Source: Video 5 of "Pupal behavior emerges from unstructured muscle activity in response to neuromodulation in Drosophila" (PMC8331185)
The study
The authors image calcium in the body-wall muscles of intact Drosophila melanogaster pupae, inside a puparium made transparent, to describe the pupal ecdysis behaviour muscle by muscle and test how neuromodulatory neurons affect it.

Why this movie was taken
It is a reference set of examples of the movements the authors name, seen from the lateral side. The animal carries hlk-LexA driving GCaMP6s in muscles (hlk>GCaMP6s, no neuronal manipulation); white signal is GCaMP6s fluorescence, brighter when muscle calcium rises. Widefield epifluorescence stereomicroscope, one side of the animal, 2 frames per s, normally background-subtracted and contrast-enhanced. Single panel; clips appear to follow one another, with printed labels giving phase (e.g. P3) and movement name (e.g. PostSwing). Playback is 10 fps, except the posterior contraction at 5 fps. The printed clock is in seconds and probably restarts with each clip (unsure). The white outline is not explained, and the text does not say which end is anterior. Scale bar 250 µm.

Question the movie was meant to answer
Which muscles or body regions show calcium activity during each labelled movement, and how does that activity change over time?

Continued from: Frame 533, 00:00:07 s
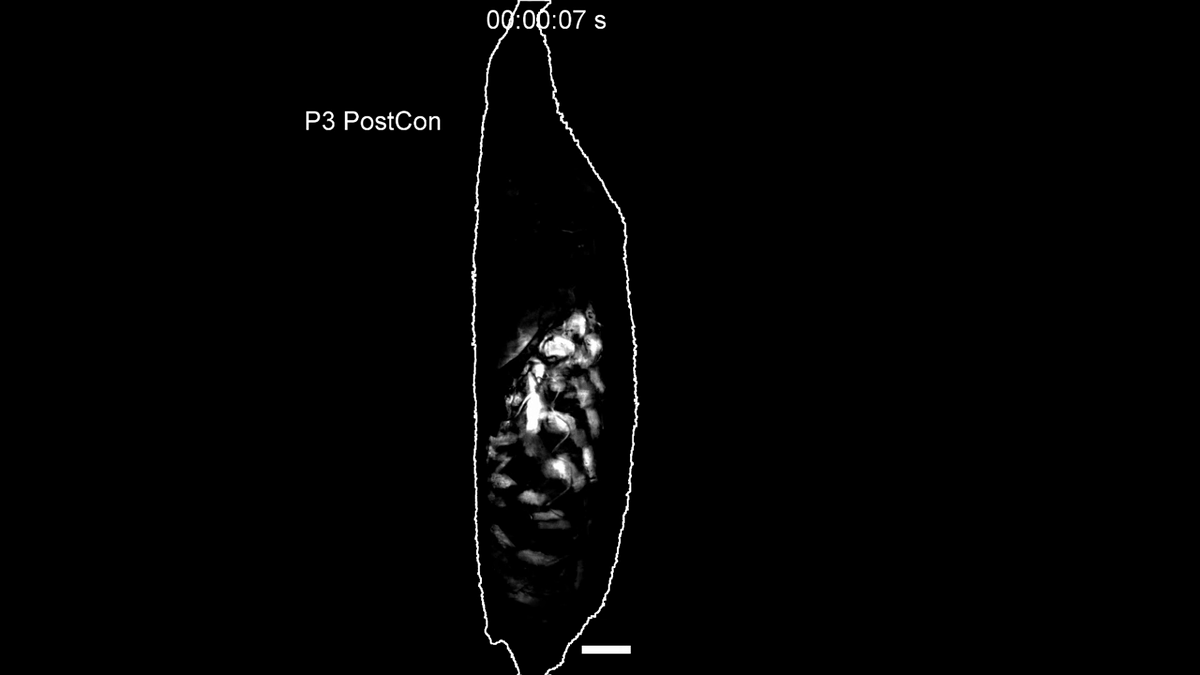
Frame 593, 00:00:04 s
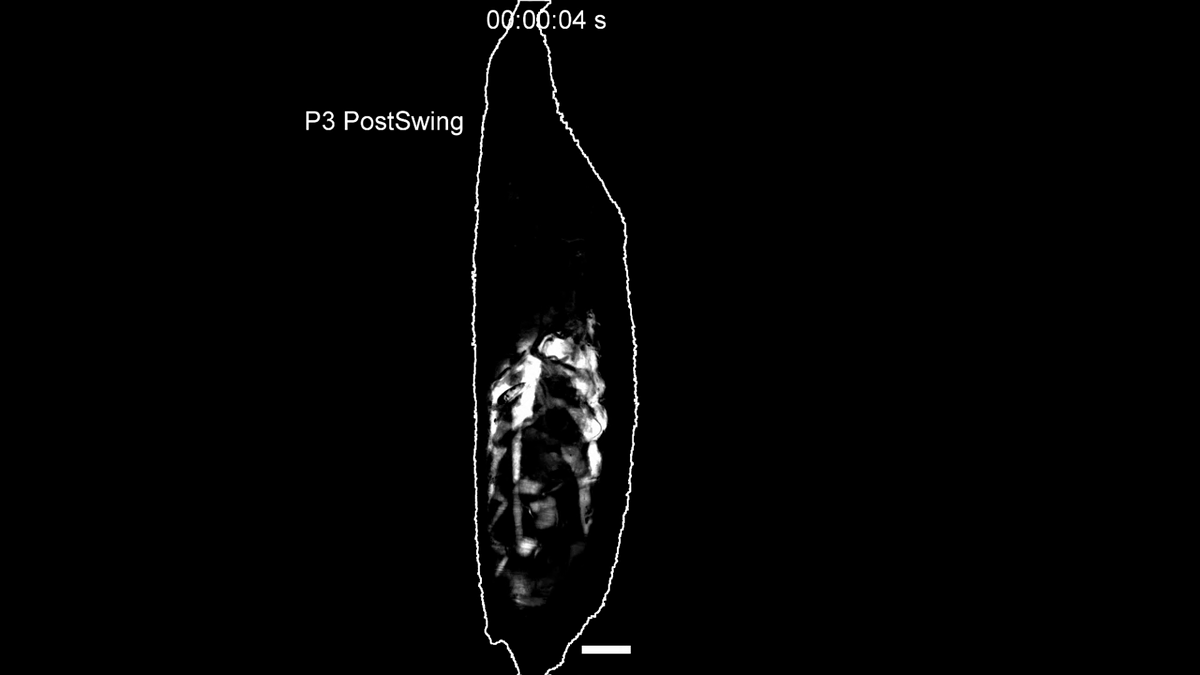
The pupa ends the posterior contraction and launches a PostSwing, a longitudinal wave running from the presumed anterior end backward. In the last seconds of PostCon, two transverse groups well behind mid-body bunch from elongated strips into compact blocks. The mid-body longitudinal muscle and fan meanwhile fade by 8 to 9 s, so that drive lasted about 5 s and did not outlive the contraction. The patterns at 9 s and the new 0 s nearly match, so the clips are probably continuous or overlapping and the swing grows directly out of the contraction.

At 0 s the most anterior longitudinals are already bright. The next segment's become intense by 2 s and the thin ones behind brighten by 4 s, on both flanks in step, while segments already recruited stay active. The mid-body transverse muscles are mostly dark as the front passes. Circumferential drive thus again precedes longitudinal drive, as in parts of the P2 Swing, but the wave travels in the opposite direction. The motor circuit can probably be started from either end. In other work, phase III waves likewise run from front to back, and muscle activity on the two body sides rises together (PMC5720592); this side view cannot show the second point.

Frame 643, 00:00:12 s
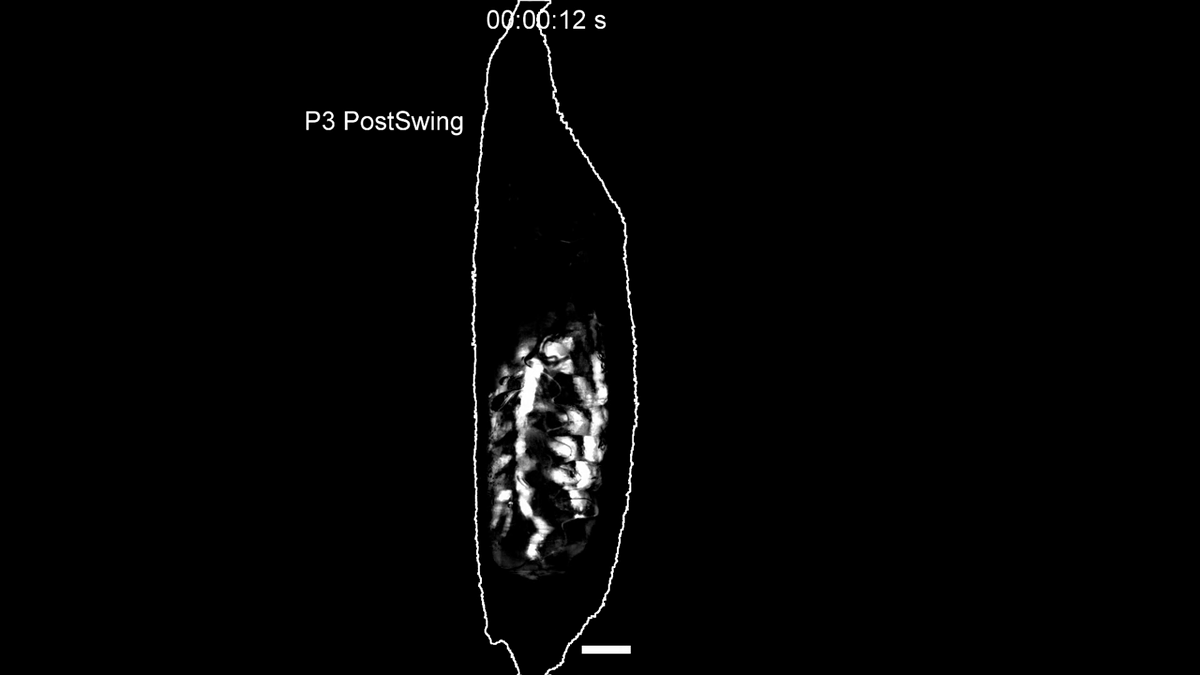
The PostSwing wave reaches the presumed posterior end by about 8 s, then becomes a whole-abdomen hold. From 5 to 6 s, longitudinal muscles in two successive segments on one flank become intensely bright and thick, and the adjoining short, probably oblique, fibres light with them. The longitudinal chain nearer the other flank strengthens backward to 8 s. A compact terminal muscle on that chain is already bright at 5 s, ahead of the fibres leading to it, so recruitment is not strictly sequential. The transverse blocks left from PostCon fade as the front passes.

The posterior limit of signal is pulled about 150 µm forward, and the chain's rear fibres come to lie in a zigzag, probably because the shortening segments crowd together.

From 8 to 12 s almost nothing changes. Unlike P2 Swing, with its roughly two-segment span, most recruited segments stay bright and short, although the most anterior flank muscles weaken. Sustained shortening suggests tonic motor firing rather than GCaMP lag alone, probably keeping haemolymph pressed forward.

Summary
Motor neurons excite segmentally repeated body-wall muscles in the pupa. Calcium rises, the fibres shorten, and the timing across segments determines the movement. Taking the AntComp label to mark the head end, which fits the forward direction of phase I and II waves in other work (PMC5720592, PMC4581697), Lift holds muscles active near the posterior end to 12 s. RollCon sends a transverse-led wave forward (0–9 s). P2 Swing recruits transverse, oblique and longitudinal muscles forward from 0 to 7 s, then fades by 12 s after a late drive confined to one flank. In P2/P3 Brace, transverse groups activate from the head end backward and stay short through 6 s. P3 Crunch co-contracts posterior segments by 3 s, adds anterior muscles from the other end by 6 s, and holds drive on one posterior flank toward 18 s. AntComp adds mostly oblique and crossing muscles to a transverse squeeze and holds it at 8–13 s. PostCon recruits mid-body and posterior muscles (2–9 s), and PostSwing sweeps backward, then holds most of the abdomen at 8–12 s. The same muscles thus serve both travelling waves and sustained postures, which probably move and pressurise haemolymph; pressure and head eversion were not seen.

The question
The movie answers this partly. It clearly shows which regions activate: posterior muscles in Lift (4–12 s); posterior muscles, then anterior transverse and flank muscles, in Crunch (3–6 s); successive transverse, then longitudinal, groups in RollCon (1–9 s); all three sets in Swing (1–7 s); six transverse groups in Brace (0–6 s); anterior to mid-body muscles in AntComp (6–13 s); mid-body fan and posterior groups in PostCon (3–9 s); and longitudinals on both flanks in PostSwing (2–12 s). Timing is clear between segments but weaker within them at 2 frames per s with slow GCaMP decay. Muscle identities and left-right alternation remain unresolved. All clips share one outline, so they probably show a single animal and say nothing about variability. Rotation and bunching could also alter brightness.

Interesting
1. Transverse muscles often activate before others, in RollCon, parts of Swing, and AntComp, the reverse of larval crawling (PMC4980426). Circumferential stiffening may prepare segments for shortening, although in AntComp the segments shorten little (spacing changes by a tenth or less). I am moderately confident. Faster imaging with identified muscles, and silencing transverse motor neurons, would test this.

2. Swing releases segments behind its front, with strong longitudinal drive spanning about two, whereas PostSwing travels the opposite way and leaves most segments contracted. Phase-dependent modulation may change both where waves start and how long motor neurons fire. The contrast is clear in these clips; its cause is a guess. Motor-neuron calcium imaging, with CCAP or bursicon neurons silenced, could test it.

3. The same six transverse groups appear in Brace and AntComp, but the row shrinks from about 1.3 to 1.0 mm. The groups nearest the head end move back about 300 µm and the rearmost only about 40 µm, so the abdomen has shortened from its front and no anterior group has gone silent. The contraction itself may account for some of this. In other work the head everts early in phase II (PMC4581697), so the shift may accompany or follow eversion rather than prepare for it; that link is a guess. Continuous imaging with a calcium-independent muscle or cuticle marker through head eversion would test it.

